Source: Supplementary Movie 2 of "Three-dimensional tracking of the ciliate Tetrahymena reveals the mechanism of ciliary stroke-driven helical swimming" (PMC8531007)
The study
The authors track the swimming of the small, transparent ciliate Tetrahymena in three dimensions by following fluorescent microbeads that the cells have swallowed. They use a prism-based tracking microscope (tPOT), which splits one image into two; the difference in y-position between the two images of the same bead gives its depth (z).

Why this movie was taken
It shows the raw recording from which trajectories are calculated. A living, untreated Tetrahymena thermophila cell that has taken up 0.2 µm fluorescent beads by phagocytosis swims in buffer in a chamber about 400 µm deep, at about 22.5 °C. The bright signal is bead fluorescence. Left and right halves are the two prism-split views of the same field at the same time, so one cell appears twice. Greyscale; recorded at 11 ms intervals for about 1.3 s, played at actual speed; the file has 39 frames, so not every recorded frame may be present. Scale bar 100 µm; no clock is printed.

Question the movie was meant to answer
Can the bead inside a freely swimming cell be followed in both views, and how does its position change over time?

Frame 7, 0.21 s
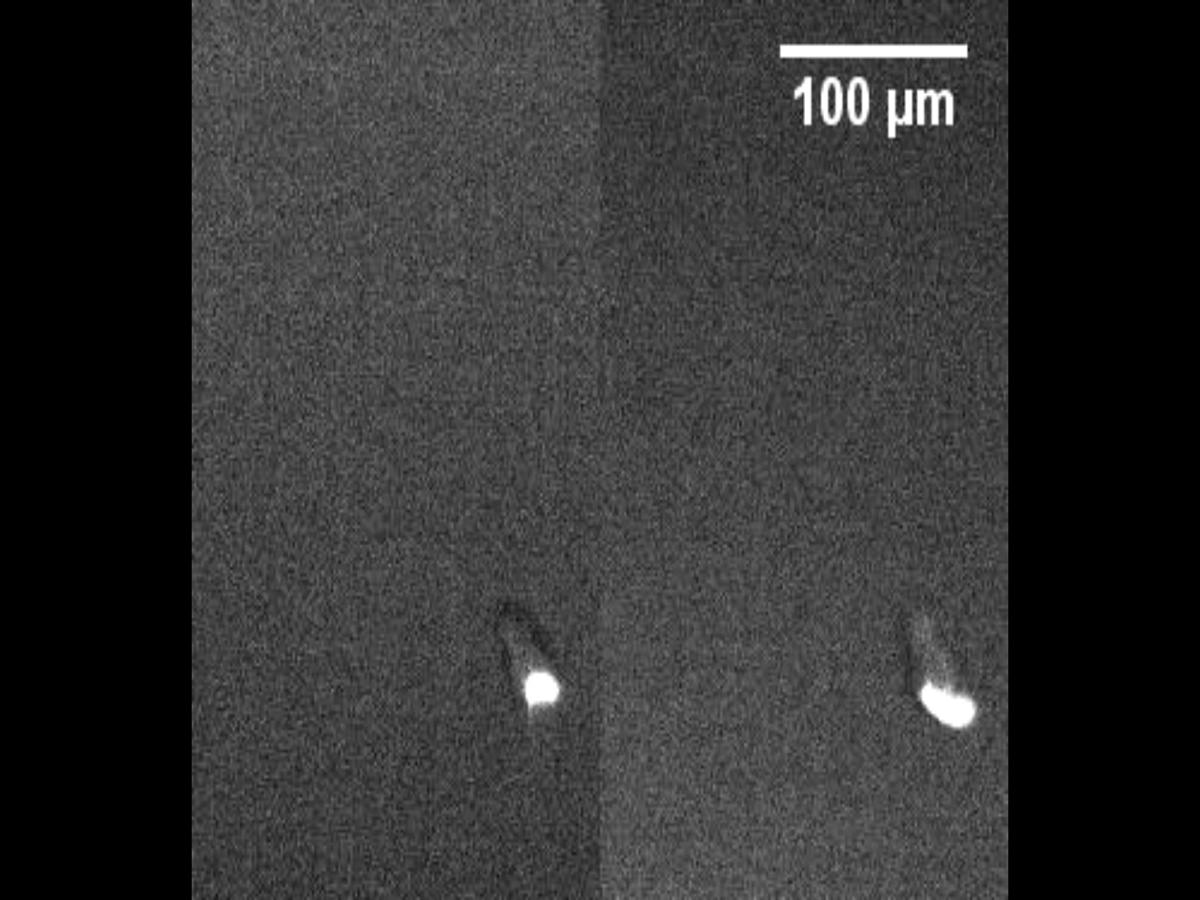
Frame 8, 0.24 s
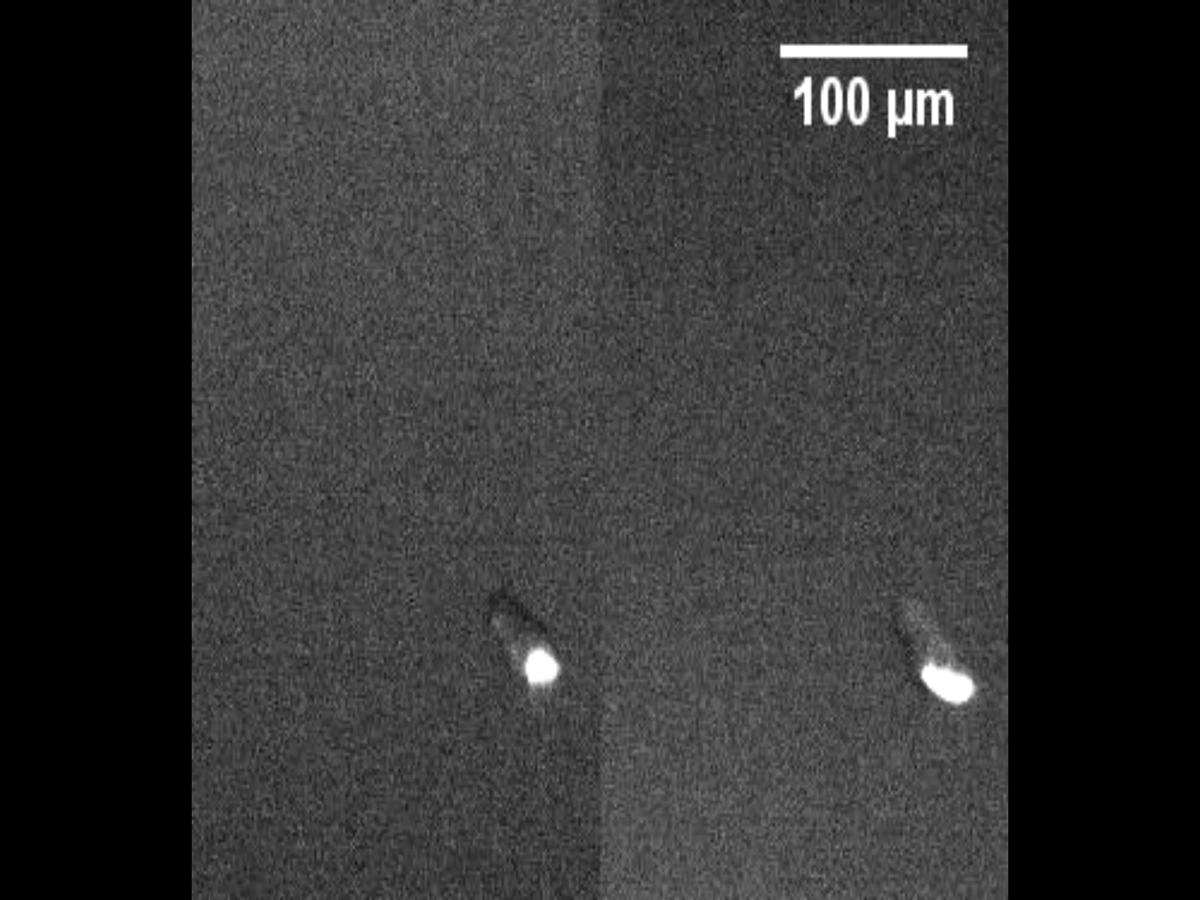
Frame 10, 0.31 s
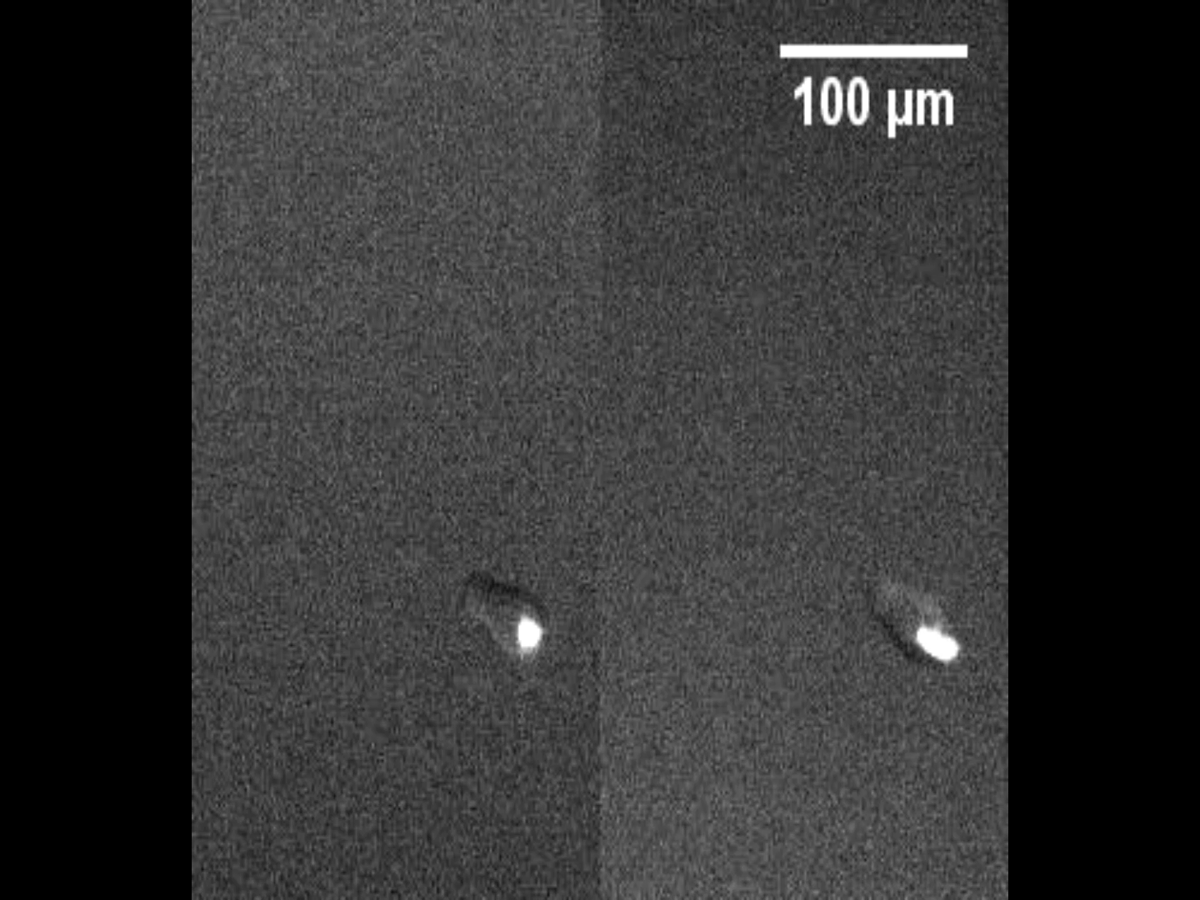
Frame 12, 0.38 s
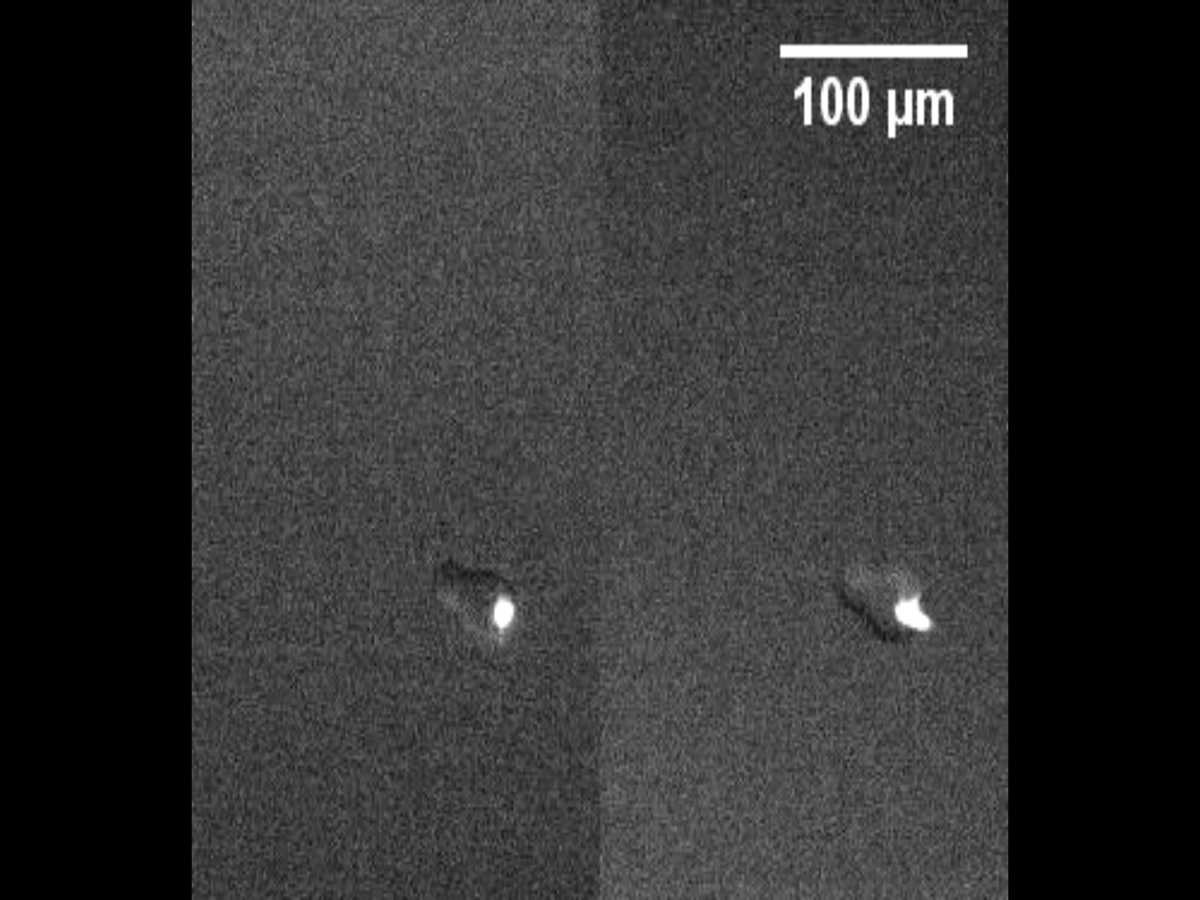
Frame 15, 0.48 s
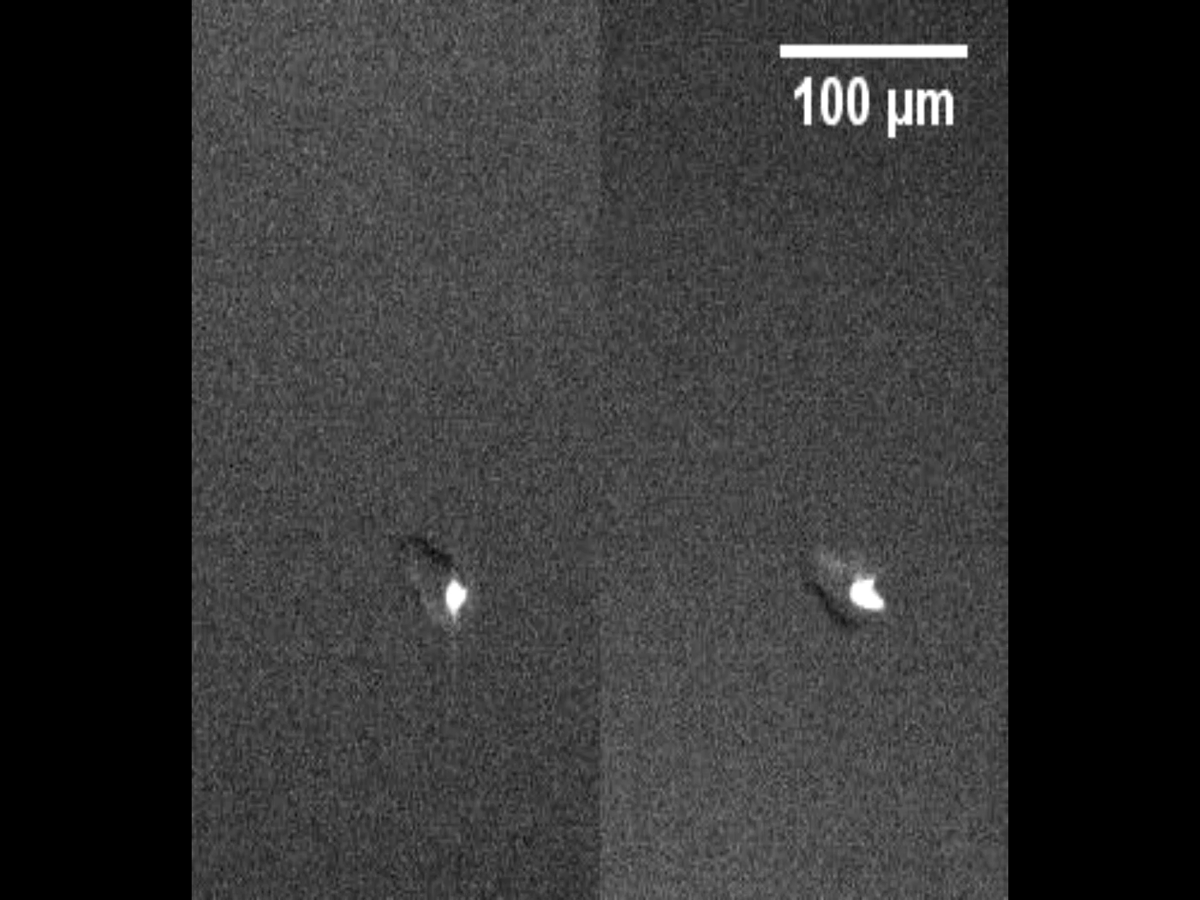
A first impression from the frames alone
In-plane speed falls strongly on only one side of each helical turn, and the depth signal seems too small to explain it by tilt alone. Seen: the beads move at about 230-250 um/s while the height mismatch falls, but only about 160-175 um/s while it rises, in both cycles. A helix whose axis lies in the image plane should slow twice per turn by similar amounts. Inference: with a heading swing of about 40 degrees either side of the mean path, this asymmetry needs the helix axis to tilt roughly 13 degrees through depth. That predicts successive rises about twice as large as falls. The measured sequence is a fall of about 7-8 um, rise of 10, fall of 9 and rise of 11 or more (mismatch units), closer to 1.25 to 1 and a tilt of only a few degrees. The remainder could be real thrust variation tied to roll phase (for example a stronger or weaker ciliary face, or the oral side), a non-circular helix, or a mismatch that is not linear with depth.

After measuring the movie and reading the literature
Bead slows once per turn; cell front doesn't
In two turns of one Tetrahymena cell, a bead cluster near the rear looks slower on one side of each corkscrew turn, but the front of the cell shows little matching slowdown, so a whole-cell change in pushing force is unlikely and viewing tilt, bead positioning or body pitching fit better.

What could not be tested comes first: no fixed bead moved through depth is in the file, so a leak of depth into the sideways position cannot be measured, and no other cell could be tested (0 of 4 movies). Everything below rests on two turns of one cell.

The bead cluster near the rear does slow once per turn. The movie is stretched vertically by about a third, seen in its stated size, its tall lettering and a cell that seems to shorten when it leans. After correction the bead averages 238 um/s while the depth mismatch falls and 176 while it rises, in 2 of 2 turns. A shallow dip also occurs in the falling half, so the slowing is unequal rather than one-sided. The mismatch steps match the reader's.

Is it thrust? A constant-speed helix fitted to the whole movie tilts 4 to 5 degrees and already predicts unequal dips, about 182 and 212 um/s against 160 and 230 measured. So tilt explains part, and the reader was right that it falls short, although fits to half the movie give 10 to 13 degrees and show how loosely tilt is fixed.

The bead alone would favour thrust: a once-per-turn forward term fits better than a depth leak in 3 of 3 windows, with one extra parameter. The leak required is also large, and the laboratory averages its two views. But thrust moves the whole cell. The anterior tip, averaged over both views, differs by only 7 um/s (0 to 13 over 8 settings), whereas adding the fitted modulation to the images raised this to 50. The tip is a faint edge, and the second turn alone shows a small difference (225/204), so this weighs against thrust without excluding it. The body also looks shorter in the slow phase in 12 of 12 settings, as expected if it points more out of the plane.

Seen: the bead's unequal speed, its dependence on view, and the tip's near-constancy. Inferred: that the remainder belongs to bead placement or to body pitching. These two are not separated.

The paper fits straight lines to averaged traces and plots no speed within a turn; its fixed-bead figure shows noise far too small to matter but does not test a systematic leak. Its figures 1 and 2 and Supplementary Figs 1, 2, 8 and 10 were viewed. Searches found no matching report. The finding is real in the image, but as evidence for uneven ciliary pushing it is weak.

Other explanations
Tilt alone with exact two-view averaging: about 0.1. My geometric estimate from 160/232 um/s is about 12 degrees (inference), whole-movie fits give 3-5, half-movie fits 10-13.

Whole-cell thrust variation with roll phase: about 0.12. For: best bead fit in 3 of 3 windows. Against: the tip difference is 7 um/s where 50 was recovered in the positive control. Turn 2 alone (225/204) leaves a little room.

Non-circular or curving path, or periodic body pitching: about 0.25 as the main cause (part of it counted in the 0.6 above). For: cells in Supplementary Fig. 10 have unequal y and z amplitudes; bead and tip move differently. Not tested directly.

Mismatch not linear with depth: under 0.05. Methods state linearity over +/-50 um; fitted radius 18 um. Different blob edges give mismatches differing by 1-3 um.

Random tracking noise: rejected. A fixed bead scatters 0.03-0.06 um in x and y (Supplementary Fig. 1), and the pattern repeats in 2 of 2 turns. That figure tests noise, not systematic leak.

Vertical stretch of the movie: real, but the bead difference survives correction.

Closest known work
Nearest: PMC8531007 (opened; source) - same movie, steady helix parameters, two-spot cells; left over is only the within-turn speed pattern of the bead and its near-absence at the cell front, in one cell.
PMC12517402 (passages read): same group, single Tetrahymena cilia of held cells; states xy = average and z = difference of the two images.
PMC9537190 (passages read): same averaging convention.
PMC7617974 (passages read): Chlamydomonas model; small flagellar asymmetry gives superhelices, fast variation at beat rather than roll frequency.
PMC8187229 (passages read): simulated ciliated swimmers, velocity variation over the beat cycle.
No passage read reports once-per-turn speed change in Tetrahymena; unequal in-plane speed of a tilted helix is elementary geometry.

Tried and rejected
Scale-bar pixels for both axes: rejected, movie is stretched. Centroid threshold: 120-235 gave the same fits. Blob edges: same sequence, 1-3 um scatter. First tip pass (left view only) was noisy; repeated over 12 settings, then in both views over 8 settings with a positive control. Using the tip as a second depth signal: failed. Thrust term versus leak on partial windows: thrust term fits better, reported against my reading. Movies 4 and 5: tracker too jumpy. Seven literature searches, no direct match.

